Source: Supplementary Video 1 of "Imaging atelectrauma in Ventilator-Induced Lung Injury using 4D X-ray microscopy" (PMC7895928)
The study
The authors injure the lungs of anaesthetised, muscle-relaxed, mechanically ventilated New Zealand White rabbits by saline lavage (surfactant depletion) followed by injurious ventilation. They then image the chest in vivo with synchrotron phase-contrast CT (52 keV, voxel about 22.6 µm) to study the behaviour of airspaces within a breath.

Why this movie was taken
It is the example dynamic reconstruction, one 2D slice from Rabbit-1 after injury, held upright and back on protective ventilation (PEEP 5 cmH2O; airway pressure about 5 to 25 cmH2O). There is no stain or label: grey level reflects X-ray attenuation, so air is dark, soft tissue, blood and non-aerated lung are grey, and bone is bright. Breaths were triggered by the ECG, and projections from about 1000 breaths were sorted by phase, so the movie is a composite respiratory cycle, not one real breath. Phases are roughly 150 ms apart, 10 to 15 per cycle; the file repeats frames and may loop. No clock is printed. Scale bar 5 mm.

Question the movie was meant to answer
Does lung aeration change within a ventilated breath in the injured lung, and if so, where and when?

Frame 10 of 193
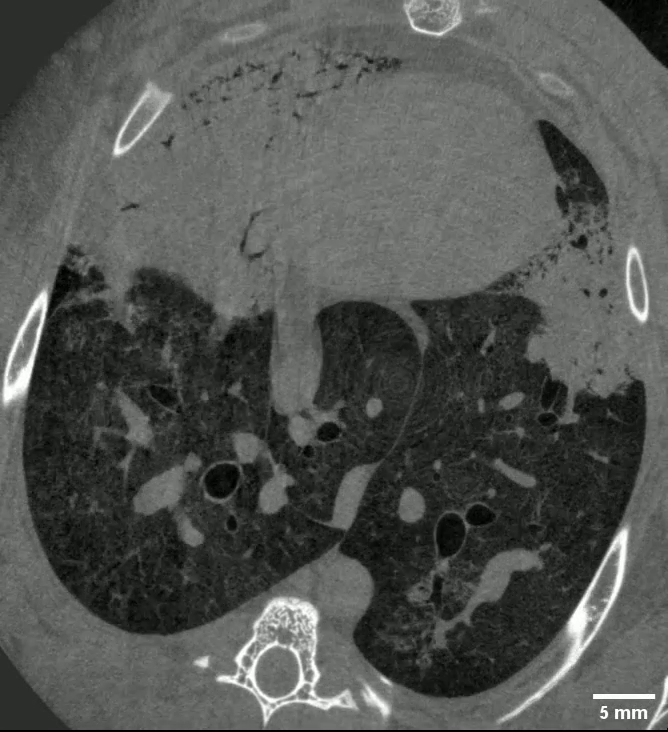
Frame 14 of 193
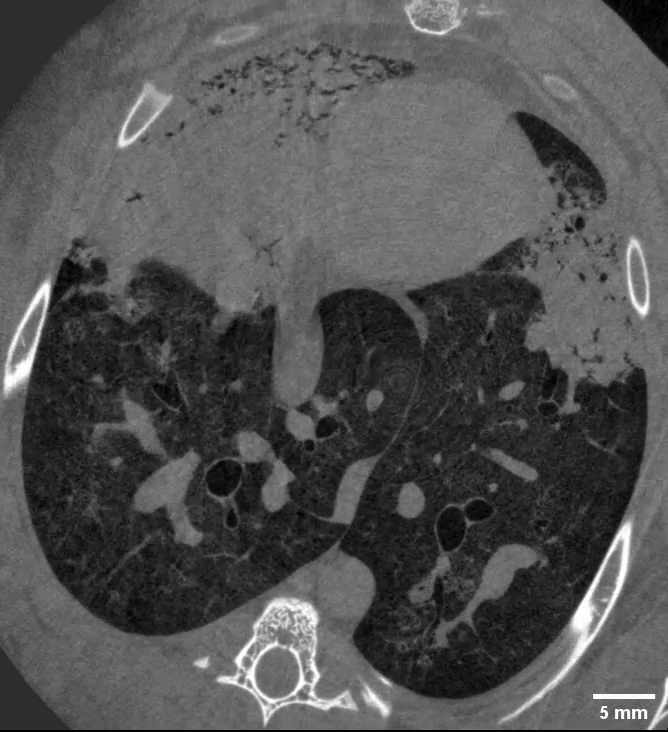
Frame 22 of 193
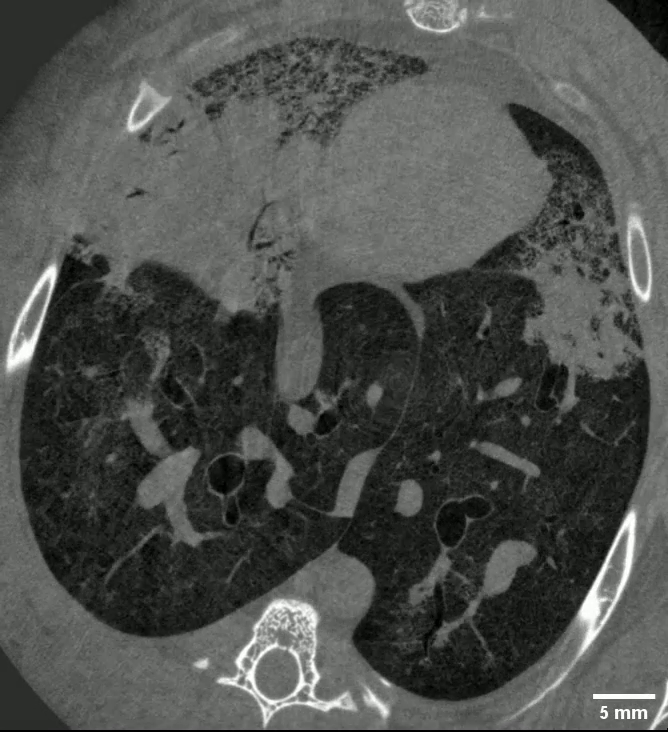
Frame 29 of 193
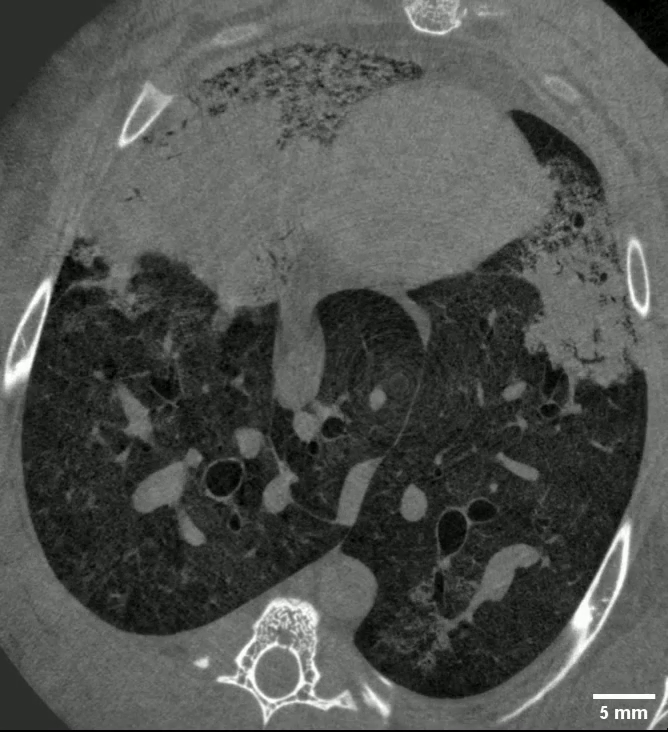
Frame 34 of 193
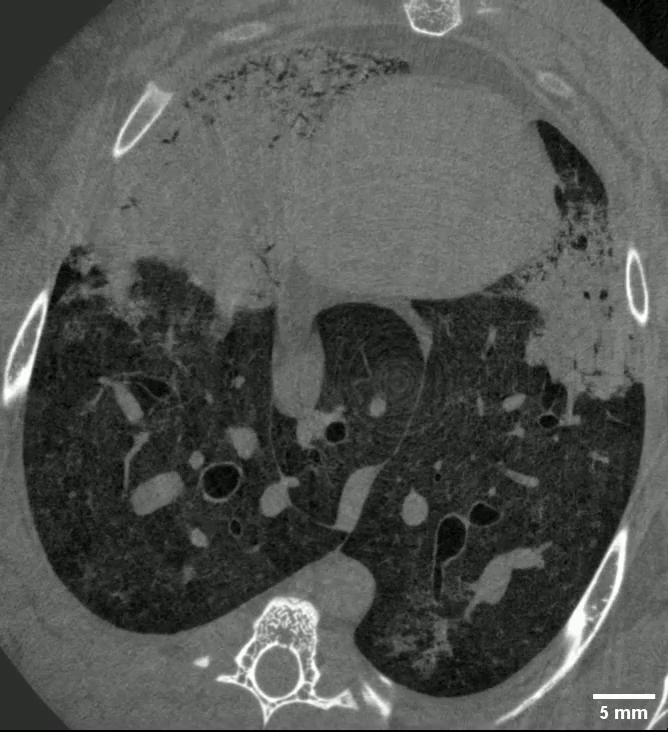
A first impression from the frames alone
Recruited airspaces look crisp in an average of about 1000 breaths, suggesting the same units reopen at the same phase each time. Seen: near peak volume, newly aerated tissue is a fine, high-contrast pattern of discrete gas pockets, not a smooth intermediate grey. Background: each phase combines projections from many breaths. Inference: if different airspaces opened at random from breath to breath, or their positions varied, the composite should blur towards grey. The crispness argues for reproducible opening of the same sites, meaning repeated stress on the same walls. It also partly qualifies the summary's statement that the composite says nothing about variation: it cannot show single breaths, but blur limits how variable they were. Hazier zones, such as the right aeration boundary, could be where opening is less consistent, or simply moving or partly fluid-filled.

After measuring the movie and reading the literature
Injured lung's gas pockets partly reopen in place
In one rabbit's scan, stitched together from many breaths, reopened lung shows distinct gas pockets; this rules out a wholly new pattern on every breath in both patches checked, but does not show that each pocket reopens every time.

The decisive test, rebuilding the scan from separate halves of the breaths, could not be run. What follows is a limit from one slice of one rabbit.

Near peak pressure, consolidated tissue behind the sternum and beside the left ribs fills with small gas pockets. They are real: dark pixels in a fixed retrosternal box rise about tenfold and vanish again, and the texture is broader and about three times stronger than heart noise. 'Crisp' needs a qualifier. The pattern is discrete, but in both patches the grey levels form one broad intermediate peak.

The movie is 12 phases replayed, so its loops are not evidence. Nor is a phase an average of 1000 pictures: it is one CT whose views come from different breaths.

I simulated that acquisition. If pockets were reshuffled completely on every breath, the patch would be almost smooth: SD 0.11 in 3 of 3 seeds, against 0.19 and 0.22 in the two patches. That model fails in 2 of 2 patches. Keeping a quarter of sites fixed fails clearly in the retrosternal patch; in the left patch it fails on SD and peak but not clearly on the gas between pockets. So some sites, probably many, are used again. That supports half of the first reader's inference.

The other half does not follow. Fixed sites that open only sometimes keep sharp edges and lose contrast. Opening on 80% of breaths, opening every breath with partial gas, and opening every breath with about 100 um of scatter all come near the data. Perfect repetition fits imperfectly: the movie's gaps hold more gas than the all-fixed models in every seed. A breath-hold CT of the same rabbit looks similarly mottled, so partial volume could explain much of the greyness. Stress on the same walls is untested. The hazier right-hand edge may be oblique, moving or flooded.

Through-plane motion is not the whole story: a figure that appears level-matched keeps the mottle, and registered maps show the left wedge opening then closing. The retrosternal patch lies in the lung the authors excluded, so recruitment there is less secure. Slow drift is not excluded.

The paper assumes periodic motion and describes a 'fine mosaic' without a repeatability test that I found; Figs 2, 3 and 6 were read as captions only. The nearest opened source, a review, reports neighbouring airspaces alternately opening and closing between scans about 1.5 min apart, which argues against perfect repetition.

Verdict: observation confirmed, interpretation partly supported; a modest bound, not a discovery.

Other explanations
(1) Fixed sites opening intermittently (roughly 70-90% of breaths): about 25%. For: fits contrast about as well. Against: expected streak noise is not seen near the patch at peak, but the expected rise (0.016-0.024 at 500 views) is too small beside native noise of about 0.055 to decide.

(2) Pockets that never close and only inflate or pass through the plane: about 10% as the main cause. For: vessels change through the plane; size-matched pocket cores are equal at peak and end-expiration (0.59, 0.60; n=7 for the latter, circular threshold). Against: Fig 4b, which appears level-matched by eye, keeps the mottle; S2 detects left-wedge opening after 3D registration. The right lung was excluded from the paper's analysis, so retrosternal recruitment is unverified.

(3) New mosaic each breath: <2%, excluded by simulation in 2 of 2 patches.

(4) Slow drift or long blocks of breaths: about 8%, not excluded. Strong one-way drift and 50-breath blocks look distorted in simulation, but that comparison was by eye; simulated anisotropy was not measured. Retrosternal anisotropy is 0.195 against 0.18 in heart at peak, yet exceeds heart clearly in other phases (0.335 against 0.141 at frames 1-4). Off-axis tissue is probably built from one half of the scan, about 500 breaths or fewer (inference from half-acquisition).

(5) Noise or compression artefact: rejected.

(6) Hazy right edge as inconsistent opening: untested; oblique edge, motion or flooding fit equally.

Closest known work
Nearest opened: PMC13156363, a 2026 review summarising Broche et al.: serial CTs of lavaged rabbits about 1.5 min apart at identical pressures, with neighbouring airspaces alternately opening and closing. Same: lavage rabbit model and a direct repeat-state comparison. Differs: stresses asynchrony, so it speaks against strict repetition. The Broche original was searched for, not found and not read. Left as new: only a simulation-based limit on reshuffling, in 1 rabbit.

PMC2206429 (passages): in vivo microscopy of subpleural alveoli filmed over five tidal breaths; recruitment/derecruitment described. Differs: pleural surface; no per-alveolus repeatability score in the passages read.
PMC8942151 (passages): related gated 4D method in rats; synchronisation 'ensured a periodic lung parenchymal motion'. Differs: no repeatability test of recruitment in the passages read.
PMC11434049 (passages): healthy mice; no sign of recruitment, and warns that through-plane motion can mimic it (rival 2).
Listings only, not opened: PMC6723999, PMC6567926, PMC4855824. Crackle repeatability was searched without a direct hit.

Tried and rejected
Could not run: split-half reconstruction (no raw projections); measured comparison with the static Fig 1 (not on disk, by eye only); simulation matched to the left patch and measured anisotropy of drift simulations (call limit).

Came out against or neutral: bimodality (unimodal, 2 of 2 patches). Gaps hold more gas than the all-fixed models in all 3 seeds. Left gaps near the 25%-fixed value. Streak noise: no power. Size-matched cores: circular, n=7. Anisotropy exceeds heart in several phases. The S2 dorsal region opens more than the wedge at frames 1-9.

Rejected: loops as repeats (copies); adjacent phases as split halves (same breaths); first simulation with the patch on the rotation centre, redone in checks. Simulations are 2D, with assumed pocket sizes and an assumed open fraction.

